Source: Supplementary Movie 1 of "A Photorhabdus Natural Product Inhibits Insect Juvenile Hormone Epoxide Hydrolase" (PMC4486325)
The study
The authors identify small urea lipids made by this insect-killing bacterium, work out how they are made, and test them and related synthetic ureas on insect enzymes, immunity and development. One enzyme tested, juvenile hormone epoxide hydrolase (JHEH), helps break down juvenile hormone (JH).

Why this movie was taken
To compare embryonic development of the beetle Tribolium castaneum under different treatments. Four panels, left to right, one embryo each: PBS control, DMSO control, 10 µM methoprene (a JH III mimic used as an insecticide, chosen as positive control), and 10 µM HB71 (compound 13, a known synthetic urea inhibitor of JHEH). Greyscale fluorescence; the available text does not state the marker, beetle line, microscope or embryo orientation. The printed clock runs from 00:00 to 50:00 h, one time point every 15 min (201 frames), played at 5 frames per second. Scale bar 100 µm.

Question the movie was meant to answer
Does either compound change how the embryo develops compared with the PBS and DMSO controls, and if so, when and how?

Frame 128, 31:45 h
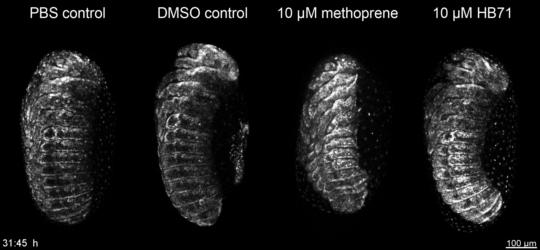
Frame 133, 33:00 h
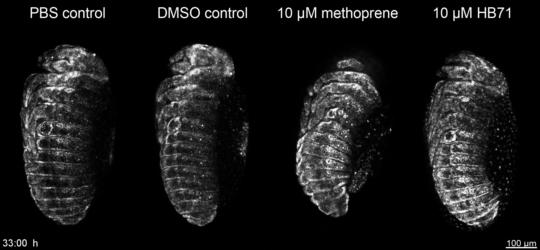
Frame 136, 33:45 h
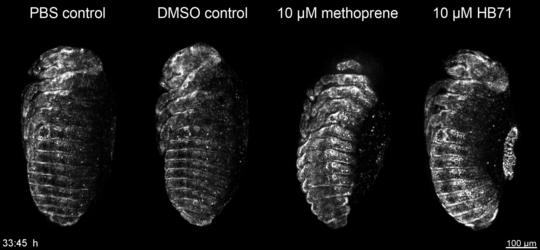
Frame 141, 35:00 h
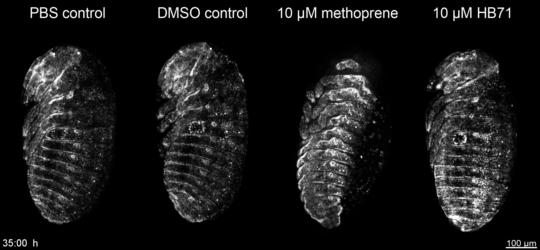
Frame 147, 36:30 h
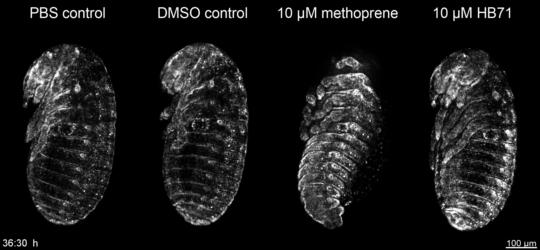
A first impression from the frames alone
Three embryos turn within about an hour of each other although their membranes withdrew up to 2.5 h apart. Seen: DMSO opens from 30:30, PBS from about 31:45 and HB71 from about 33:00. All three begin turning and tilting the head ventrally around 33:45-35:00, and all show segmental flank near the dorsal outline by about 35:30-36:30. HB71 therefore catches up. Inference: turning may be timed by embryo age, closure state or a shared external change rather than by time since rupture. Alternatives: a common disturbance of the mount, or DMSO and PBS turning gradually from earlier.

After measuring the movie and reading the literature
Beetle embryos turn closer together than membranes opened
In three beetle embryos whose outer membranes opened over 2.75 hours, the body turn that follows began about 1.5 hours apart in the same order, which looks like ordinary differences in age and pace, although three embryos cannot show what times the turn.

What cannot be settled comes first: with three closing embryos, one per treatment, no test here can tell whether turning is timed by age or by membrane rupture.

Late in Tribolium development the outer membrane opens at the head, withdraws and gathers on the back; the flanks then spread over the yolk and the body flexes ventrally. The lead was that three embryos did the second step almost together after opening far apart.

Part of this is seen. Opening is clear at 30:30 (DMSO), 32:00 (PBS) and 33:15 (HB71). The pleuropod has made 10% of its move at 33:15, 34:15 and 34:45, and half at about 34:30, 34:45 and 35:15. A 2.75 h spread becomes 1.5 h at onset and about 0.75 h at mid-turn. They do not begin together, and onset keeps the rupture order in 3 of 3. Head tilt gives the same order with a 1.25 h spread.

How much this means depends on the measure. The DMSO membrane took about an hour to withdraw, the others half an hour or less. From tail clearance, onset comes after 1.75, 1.75 and 1.25 h. The two gaps that include DMSO widen again at a later body shift. Against my reading, HB71 has the shortest interval by every measure, passes PBS at 16-20 pixels of travel, and keeps its gain on PBS: 1.25 h at opening, 0.5 h from onset to the late shift. Motion traces with rupture masked also align at less than the rupture offsets. HB71 rolls towards the camera, so distances are not fully comparable.

A common jolt is unlikely. Motion is uncorrelated at zero lag, the methoprene embryo is quiet although the same measure catches its own failed withdrawal, and outlines hold. Whether the panels were filmed together is not stated in the text read.

The source paper has no timing analysis. Figure S7B, which seems to align embryos individually, already shows DMSO behind HB71 at 04:00. The sequence is described in PMC3828757, and rupture age has an SD of 2.3 h in PMC4117572. In 23 embryos in PMC12705995, later rupture goes with a longer, not shorter, wait to closure completion, which is indirect evidence against catch-up as a rule.

I favour ordinary differences in age, pace and step length (about 65%), and give about 18% to timing independent of rupture. What is left as new is a comparison in three embryos, too few to build on. Many untreated embryos of known age, scored for opening, tail clearance and turn onset, would decide.

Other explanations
1) Turn timed by age or closure state rather than by rupture, so late openers catch up: about 18%. For: the evidence listed above as against; membrane withdrawal and flank growth can be offset after Tc-zen2 RNAi (PMC7536231). Against: onset still in rupture order; in 23 published embryos with both events, closure completion rises with rupture time with slope 1.07 and the interval is longer, not shorter, in later ones (Spearman 0.51, p = 0.013; my calculation from Table 3 of PMC12705995). That table scores the end of closure, not turn onset, and pools sublines, so the test is indirect.
2) Shared external event: about 3%. Against: onsets 1.5 h apart, no zero-lag correlation, methoprene embryo quiet, outlines steady. Not excluded: a slow temperature change. The text read does not say the panels were filmed together, so the test is limited.
3) DMSO embryo atypical (slow withdrawal; dark spot on its head before rupture): probably a contributor. It cannot explain PBS versus HB71, where the gap goes from 1.25 h to 0.5 h without DMSO.
4) Viewing angle and roll: probably a contributor. HB71 rolls until its ventral midline shows and its pleuropod travels about twice as far, which makes both fractional and fixed-distance times hard to compare.
5) HB71 speeds the step: under 5%; 1 embryo, and the paper reports no difference in completion.

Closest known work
Nearest: PMC3828757 (opened in passages): same wild-type sequence of serosal contraction, flank spreading over the equator, then ventral flexure with head movement. No comparison of turn onset with rupture time between embryos was found in the passages read; that comparison in 3 embryos is all that is left as new.
PMC4117572 (opened in passages): rupture 52.1±2.3 h and twitches 59.7±2.6 h; same kind of spread, turn not scored.
PMC12705995 (opened in passages): rupture and closure-completion times per embryo; no catch-up by my calculation; different end event.
PMC4786423 (opened in passages): rupture and withdrawal mechanics; moderate rotation in dorsal closure rare (4%).
PMC7536231 (opened in passages): delayed withdrawal relative to epidermal growth after Tc-zen2 RNAi.
PMC12538966 (opened in passages): contraction waves around rupture; turn not studied.

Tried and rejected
My first draft said the order never changes and that HB71 lost its gain. Both were too broad: order fails at 16-20 px travel, and re-widening at the late shift holds only for the two pairs that include DMSO.
Whole-trace cross-correlation peaked at 2.75 h (DMSO-HB71) and 1.25 h (PBS-HB71), equal to the rupture offsets, but partly because the rupture peak is included; masked, the best lags are shorter, and DMSO-HB71 has no clean peak (0.60 at 1.0 h, 0.74 at the search edge). Neither is used as proof.
The embryo-edge measure was confused by the serosal strip; only outlines were used. Dorsal-strip thresholds failed where tail tissue enters, so clearance was read by eye.
In resampled published triplets the spread shrank in 19% and to 0.55 or less in 0.2%; their offsets are larger and the end event differs, so this is loose.
Tail retraction as an independent age measure was viewed but is confounded by orientation.

